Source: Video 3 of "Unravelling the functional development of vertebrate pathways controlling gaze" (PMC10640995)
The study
The authors use ex-vivo head preparations of lampreys at different developmental stages, with brain and eyes exposed, to study the development of the circuits that control gaze. They stimulate brain areas, the labyrinth or the eyes, and record eye movements and neuronal activity.

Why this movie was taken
A camera placed above the preparation films both eyes at once while the anterior octavomotor nucleus (a vestibular nucleus) is stimulated electrically (4 pulses, 10 Hz). From the text, this is a 68 mm sea lamprey larva. Centre: the video, with coloured dots that appear to be DeepLabCut tracking labels. Side panels: graphs drawn during the movie, which should be eye position, purple for the left eye and green for the right, following the paper's figure. The paper does not explain the red and cyan dots; one may be a reference label used to subtract movement of the preparation. No clock, scale bar or stimulus mark is visible in the frames supplied; playback speed is not stated.

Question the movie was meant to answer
Do the eyes move when this nucleus is stimulated, and how do the movements of the two eyes relate to each other?

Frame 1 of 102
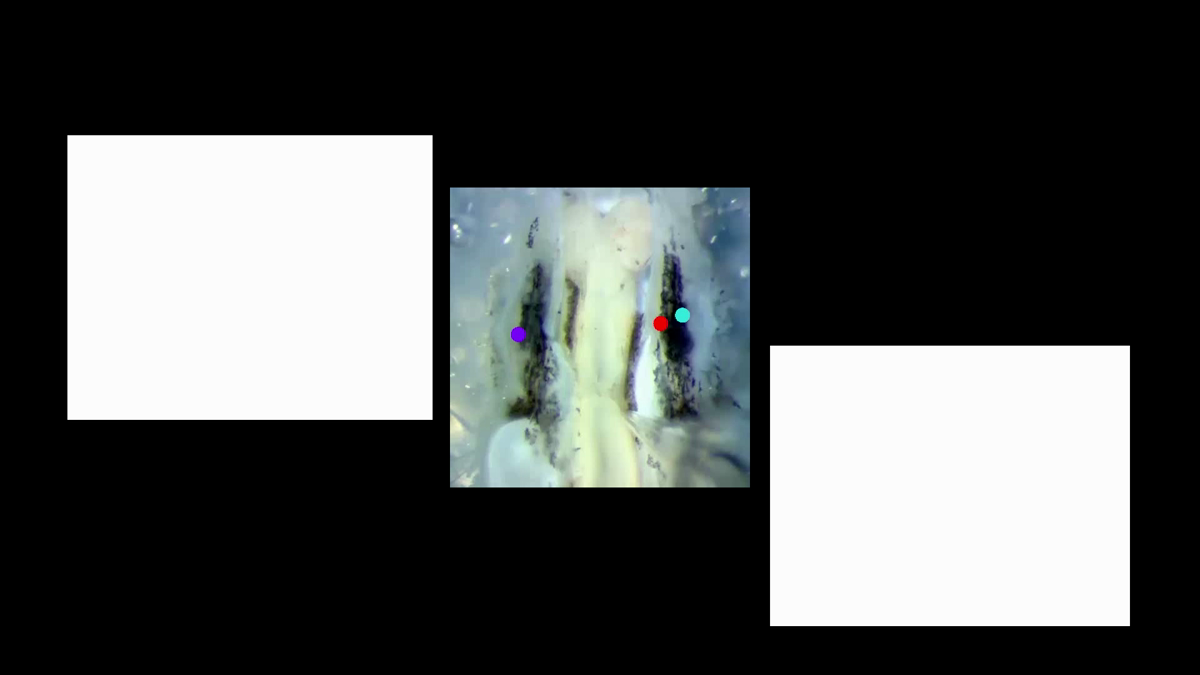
This is the gaze-stabilising circuit of a lamprey larva, with brain and eyes still connected. In lampreys, hair cells in the labyrinth signal head movement through the eighth nerve to the octavomotor nuclei. Neurons of the anterior octavomotor nucleus excite ocular motoneurons in the brainstem, and these contract the extraocular muscles so that the eyes counter-rotate and the image stays steady. Stimulating the nucleus bypasses the labyrinth and asks whether the path from vestibular nucleus to muscle already works. It is a telling question at this age, because larval eyes are small, buried under skin and, from other work, still immature, with image-forming vision maturing late.

The pale brain runs along the midline, flanked by dark pigmented tissue. The tracking labels sit along the outer pigmented bands, presumably on or beside the eyes, whose outlines are hard to separate from surrounding pigment. The rounded, translucent body behind one band is possibly an otic capsule.

The traces are still empty, so this frame gives only a starting position; one still cannot show whether the eyes are at rest or whether stimulation has begun. If the pathway is functional, both eyes should shift, and their relative directions will show how it coordinates the two sides.

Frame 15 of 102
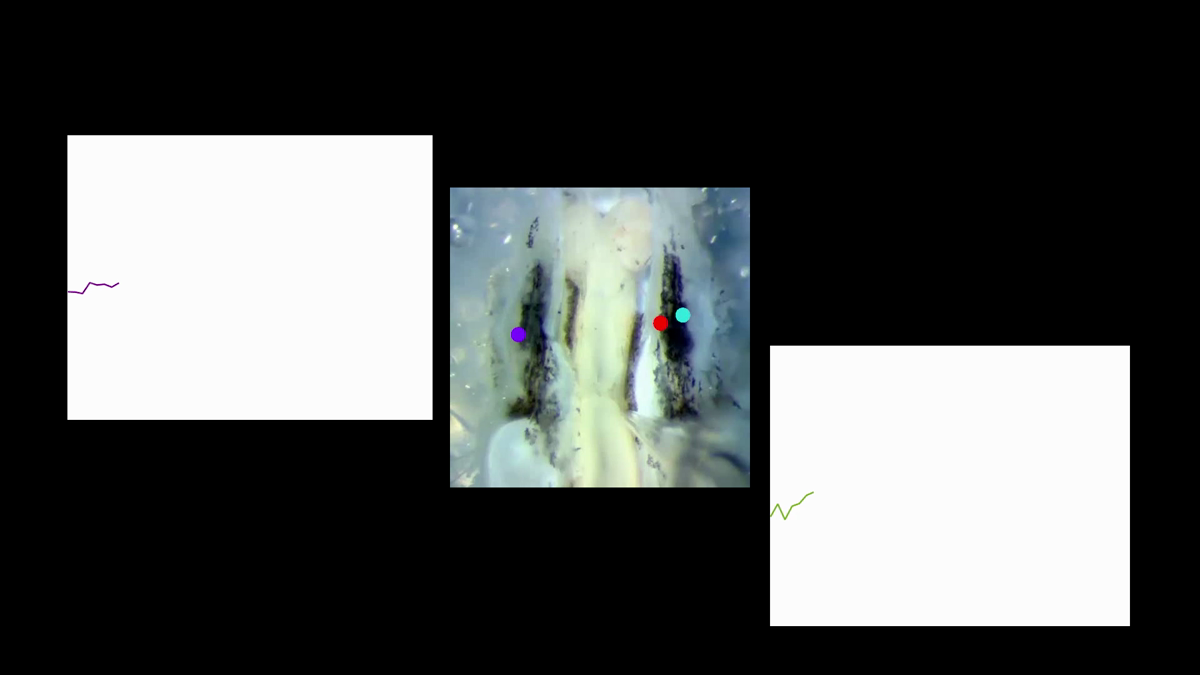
The eyes are essentially holding still, so the motoneurons are probably not yet driving a coordinated contraction of the extraocular muscles. The traces have started and the left eye's wavers around its starting level, while neither the tracked points nor the pigmented tissue beside the brain shifts visibly. With the head fixed, the labyrinth should report no rotation, so a quiet baseline like this is what I would expect before the nucleus is stimulated, though nothing marks the pulses.

The right eye's trace, after an early zigzag, climbs over its last few points without a matching climb on the left. The climb is only modestly larger than that zigzag, and the graphs have no scale. It could be a slow drift of the eye, a change in resting muscle tone, slight movement of the preparation or tracking noise. A real response should stand clear of this level of variation, so how the two eyes are coordinated is still undecided.

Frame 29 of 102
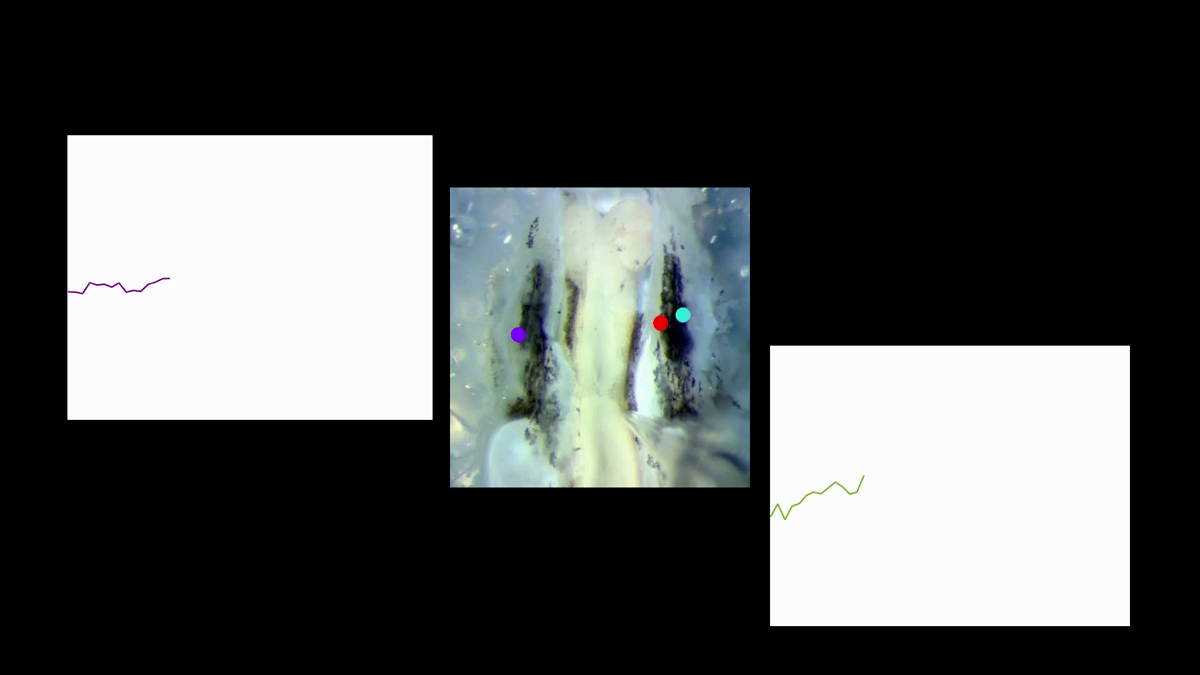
Neither eye has yet made a clear response, and the motoneurons probably have still not fired together. The right eye's trace continues its upward creep, with a brief dip before its last rise, and its total climb is now more than twice the early zigzag. The pigmented tissue around that eye does not follow: it stays in place while its label creeps outward. The creep therefore looks more like slow wandering of the tracking point than a real drift of the eye or a change in muscle tone. The left eye's trace dips back to its starting level and then rises slightly above its earlier range, again with the tissue still.

The left trace rises while the right one dips, so the small fluctuations are not consistently shared, and movement of the whole preparation is a poor explanation. A synchronous volley from the stimulated nucleus should produce an abrupt shift of the eye itself rather than this creep, so the eyes' coordination remains untested.

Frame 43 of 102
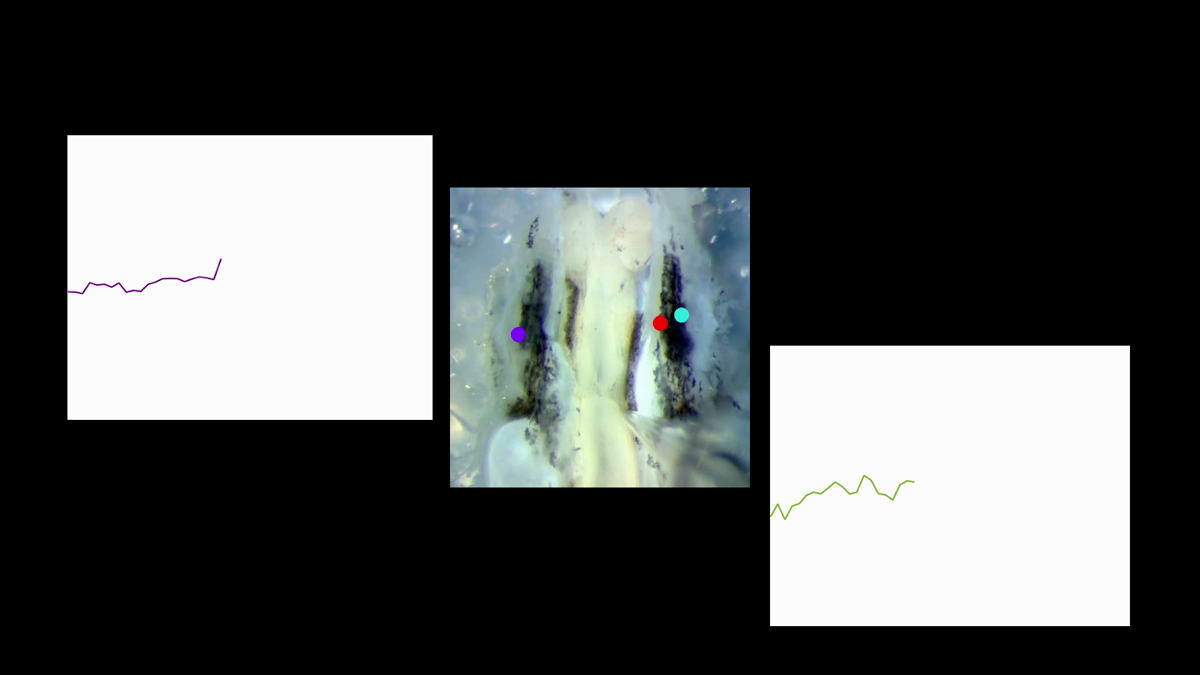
The right eye now starts to move, so motoneurons supplying it have probably begun to fire and its extraocular muscles to contract. The dark body beside the outermost right label, presumably the eye, shifts tailward and the pigment streak ahead of it moves inward and tailward, by a few percent of the band's width, after holding still through the whole preceding interval. The brain beside it stays put, so the preparation is not simply sliding. The abruptness fits a synchronous volley contracting muscle better than slow relaxation of tissue, though nothing marks the stimulus.

The graphs suggest the opposite order. The left trace jumps at its last point while the right one, after falling and partly recovering, ends flat. The right graph is drawn about one point behind its video, so it does not yet show the movement. The left eye's label and pigment have hardly moved; the inner label on the right, which appears to serve as reference, has edged toward the midline. The left jump is therefore probably mostly a change in the reference, tugged by tissue next to the moving right eye. The left eye's own answer is still awaited.

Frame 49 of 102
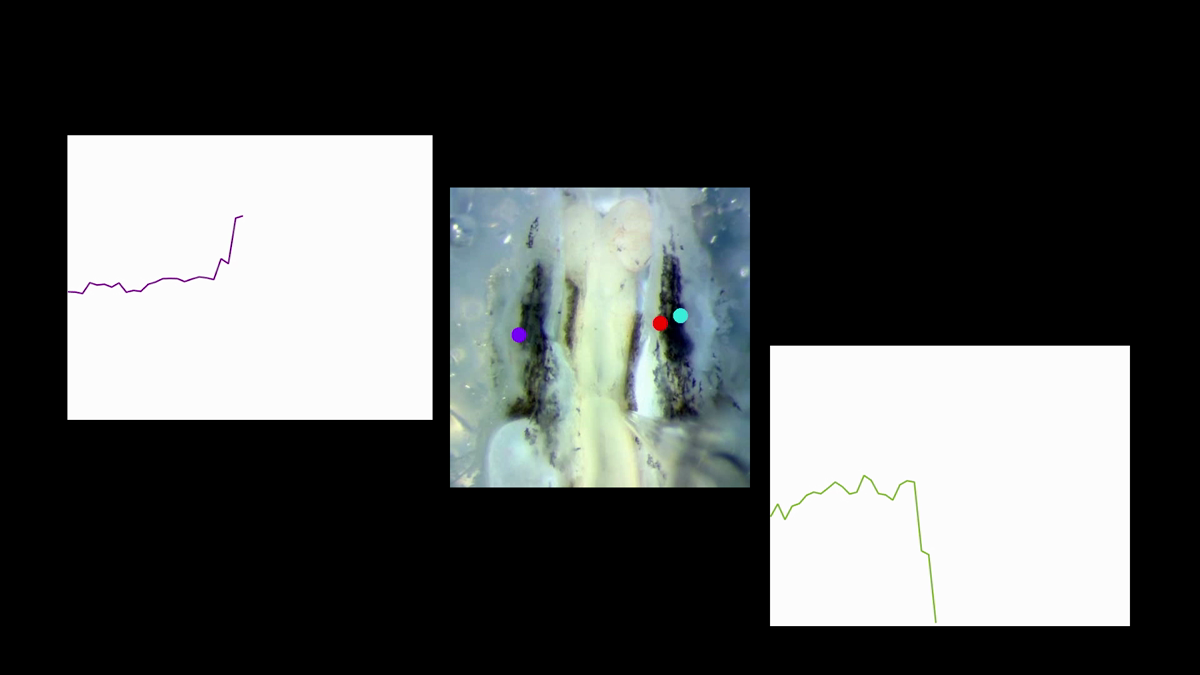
Both eyes now respond, so the stimulated nucleus has probably driven motoneurons on both sides and made the extraocular muscles contract. The right eye roughly doubles its displacement: pigment beside its label has moved inward by about a twentieth of the band's width, and the outer edge of the dark body tailward by nearly a tenth. The left eye begins at frame 47, one distinct camera image after the right. Its label edges toward the midline, but its pigment shifts far less than the right eye's. The brain moves only very slightly, which argues against whole-preparation sliding.

The traces make the paired shift look like two similar inward movements, but they report only movement toward or away from the midline. The tailward component on the right suggests a turn of the eye as well as an inward pull. On the left, pigment darkens ahead of the label and pales behind it, a hint of a small headward turn. If so, the eyes may be turning in opposite head-to-tail directions, as in a horizontal gaze shift to one side; the left movement is too small to be sure.

In adult lampreys, the anterior octavomotor nucleus projects to the oculomotor nucleus mostly across the midline (PMC9365791), so unequal drive to the two eyes would not be surprising. The traces' steps match camera images held for two points, so they need not mark separate pulses.

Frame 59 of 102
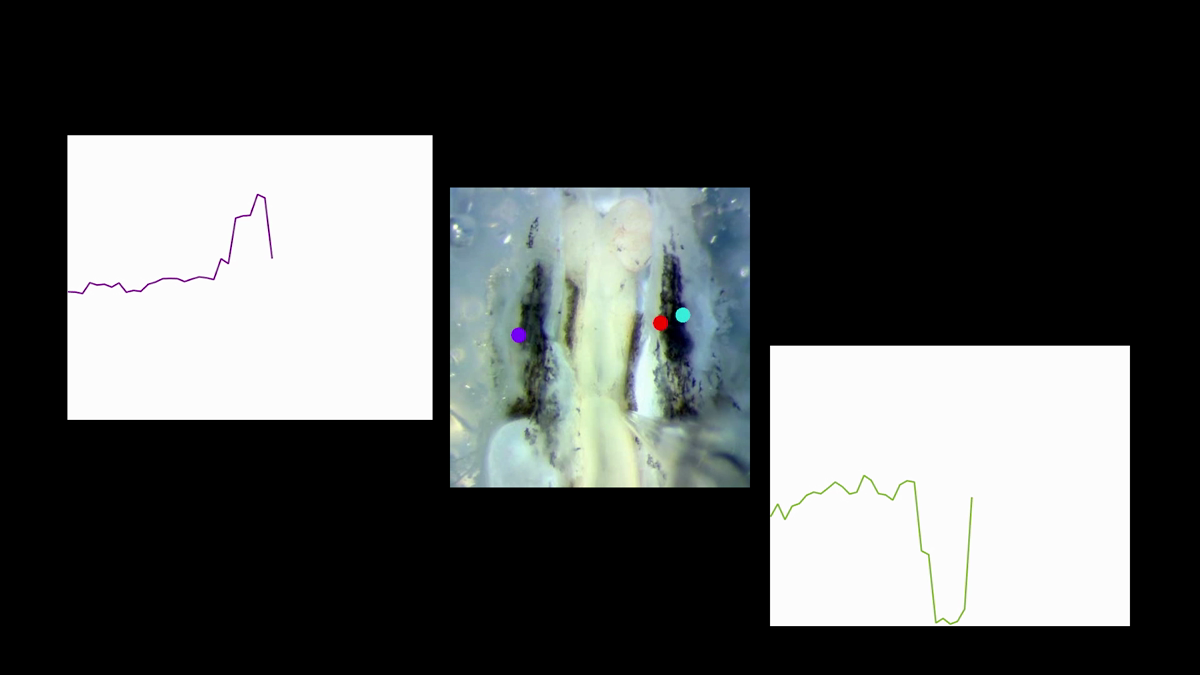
The left eye goes slightly further while the right is already letting go, so the two eyes are paired but not in step, probably because drive from the vestibular nucleus fades and muscle relaxes at different rates on the two sides. The left trace adds a third, smaller step, and the pigment around that eye changes further at the same moment, so this step has a real movement behind it. The right eye's tissue has by then eased a little from its limit. At frame 57 it has come back about halfway, although its trace already returns to its pre-response range.

The left trace falls about three quarters of the way to baseline at the same point, which makes the release look simultaneous. The left eye's pigment, however, has recovered only slightly. The right eye therefore leads the release, as it led the onset. This delay could come from the longer or weaker path to one set of motoneurons, or from different mechanics of the two exposed orbits.

The right eye does not stay deflected, so its motoneurons probably do not keep firing long after their input. Elastic recoil of orbital tissue could bring it back, with or without antagonist muscles. The camera images are too sparse to show whether each of four pulses produced its own twitch.

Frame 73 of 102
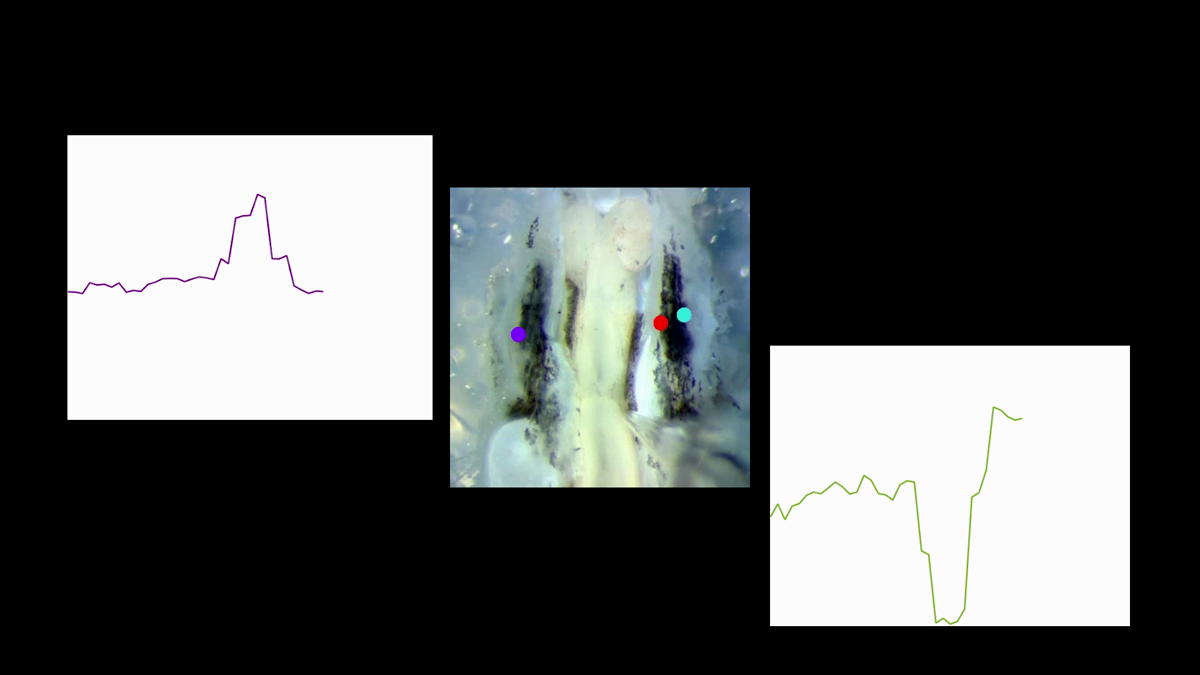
Both eyes now finish returning, the right first and the left behind it. At frame 63 the pigment around the right eye is back to within about 15% of its excursion, while the left eye is only about halfway back; by the end of the interval the right is nearly at rest and the left retains about a quarter of its change or less. The staggered return fits muscle relaxing after the drive has ended, with recoil of orbital tissue bringing each eye home.

The right trace jumps past its starting level by roughly half its inward excursion, as if that eye had swung outward. The tissue does not support this. Its label moves outward beyond its earlier position, but the pigment around it stops just short of where it began and never passes it. The overshoot is therefore mostly a tracking shift, probably because the label resettled at a different point on the dark edge. No antagonist contraction or outward-pulling tone is needed to explain the return.

The left trace, by contrast, reaches its initial level before its pigment has fully recovered, so the traces exaggerate differences in how the two eyes settle.

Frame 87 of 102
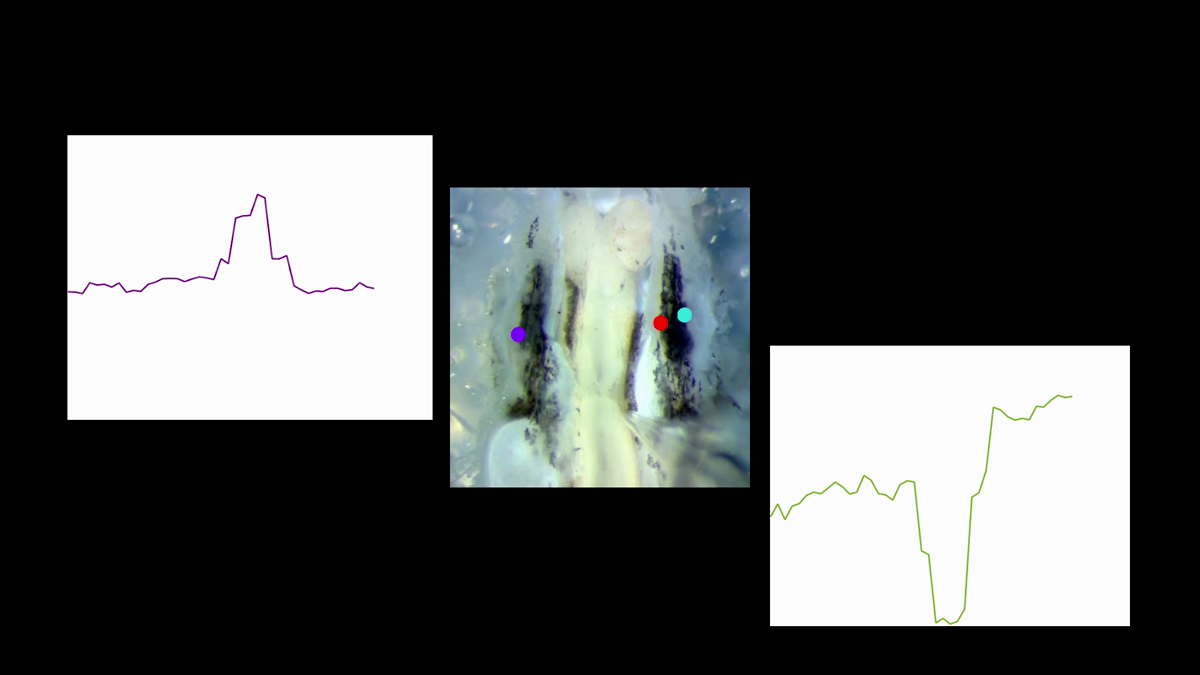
The motoneurons show no second shared burst, so the system seems to have gone quiet after one response, and both eyes rest close to where they began. The left eye's trace stays near rest, with only a small rise that half subsides, and the pigment around it continues its slow recovery to nearly its original appearance.

The right eye's trace creeps further outward in small steps before flattening, but the eye itself does not follow. The pigment around its label holds still, within about a tenth of the response size of its resting place and on the inward side of it, whereas the trace puts the eye well outside. The creep resembles the right trace's early climb, which also had no matching tissue movement. Both probably reflect wandering of the tracking point along a dark, low-contrast edge. The small inward remainder could be incomplete elastic recovery, but it is near the limit of what this film can show.

The quiet tissue on both sides fits a circuit that responds to a brief stimulus and then releases the eye muscles, without sustained firing.

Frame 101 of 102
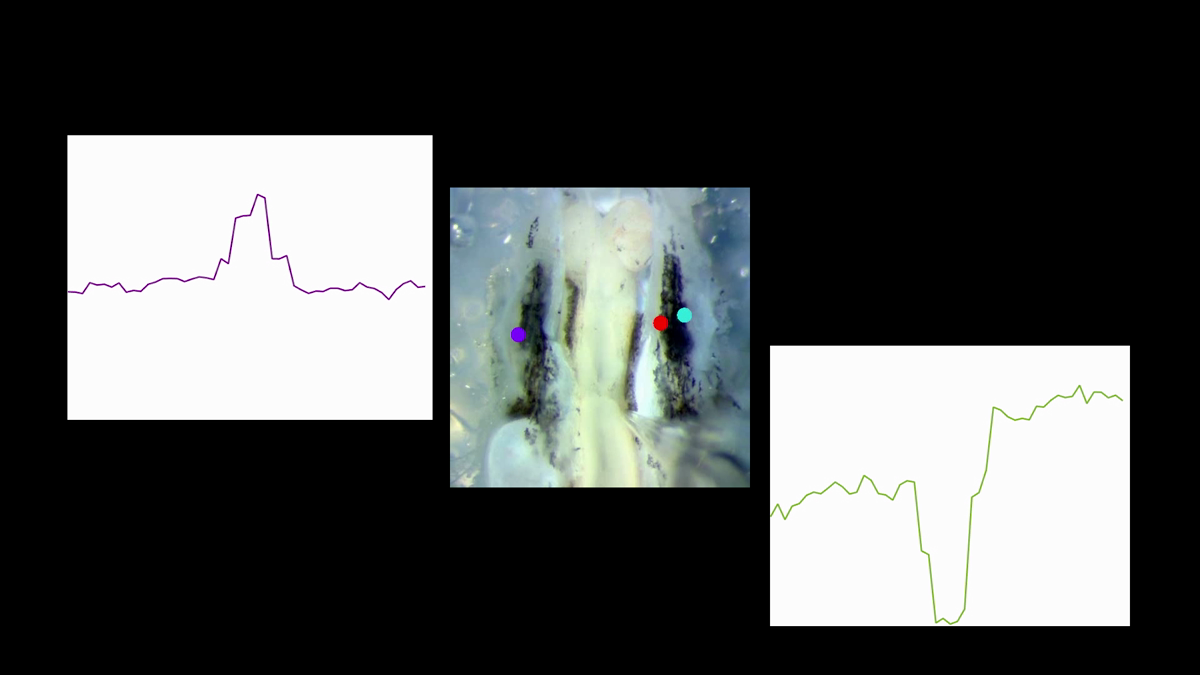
The circuit stays quiet to the end: neither eye makes a second response, so the motoneurons seem to have answered the stimulus once. The right eye's trace wavers and holds well outside its starting level, but the pigment around the eye remains almost exactly where it began, so the apparent offset is not a new eye position. The left eye dips below its earlier range on the graph and recovers, while the right trace also drops for one point. The tissue around neither eye shifts then, so this small paired dip is tracking jitter rather than a shared movement.

Overall, the eyes moved in one paired episode, the right earlier and much further than the left. Both labels went inward, and the right eye also moved tailward. This suggests that a path from the vestibular nucleus to the eye muscles already works in this larva, with unequal drive or mechanics on the two sides. Whether the eyes turned together to one side, rolled, or were partly pulled into the head cannot be settled from above. Current spread to nearby motor fibres is not excluded, and no stimulus mark ties the movement to the pulses.

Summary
In lampreys, vestibular neurons of the anterior octavomotor nucleus drive ocular motoneurons, which contract the extraocular muscles to steady gaze. Stimulating the nucleus bypasses the labyrinth and tests the rest of this path. No clock is shown, so times are frame numbers.

Until about frame 41 both eyes were still; slow wandering of the traces had no matching movement in the tissue. At frame 43 the right eye began to move inward and tailward, reaching its limit at frames 47–51. The left eye began at frame 47, moved much less and peaked at frames 53–55. The probable cause is motoneuron firing on both sides; neither muscle nor nerve activity is seen directly.

The right eye was halfway back at frame 57 and nearly at rest by frame 63–67. The left followed, about halfway back at frame 63 and nearly recovered by frame 79. The right trace ends far outside its starting level, but the eye's pigment returned to within about a tenth of its excursion. No second response followed.

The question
The movie answers partly. The eyes do move: around frames 47–55 pigment shifts strongly around the right eye and slightly around the left (compare frame 29), while the brain hardly moves. The movements are paired in one episode. On the traces they are mirror-like, both inward, with steps that coincide. In the tissue the right eye leads at onset and release, moves much further and also goes tailward.

Several things remain open. No stimulus mark ties the response to the pulses, and this is a single response with label shifts of only a pixel or two. The traces follow only movement toward or away from the midline, so they miss much of the right eye's motion. A view from above cannot cleanly separate horizontal, vertical and torsional turning from retraction, and current spread is not excluded.

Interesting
First, the right eye moved earlier and further than the left. In adults, this nucleus projects to the oculomotor nucleus mostly across the midline, with a few cells on the same side (PMC9365791), so unequal drive is plausible; the stimulated side is not given, and the two exposed orbits may differ mechanically. I am fairly sure of the order, unsure of the cause. Stimulating each side in turn while recording both sets of eye muscles would test it.

Second, the traces show both eyes going inward, whereas horizontal compensation for a head turn moves one in and the other out. Yet the right eye's dark body moved tailward, and shading around the left eye hints at a small headward turn, which together would fit a horizontal turn to one side. A torsional or retracting pattern remains possible. Confidence is low for the left eye. Side views and tracking in two dimensions could separate these.

Third, two striking features of the graphs probably do not belong to the eyes. The steps match camera images held for two points, so they need not be pulses summing in muscle, and the lasting outward offset on the right is absent from the tissue, so it is probably a tracking shift. In another film from this study an eye makes four separate twitches on a held deflection, then relaxes. Faster, higher-magnification filming with marked pulses would show whether the larval eye does the same.

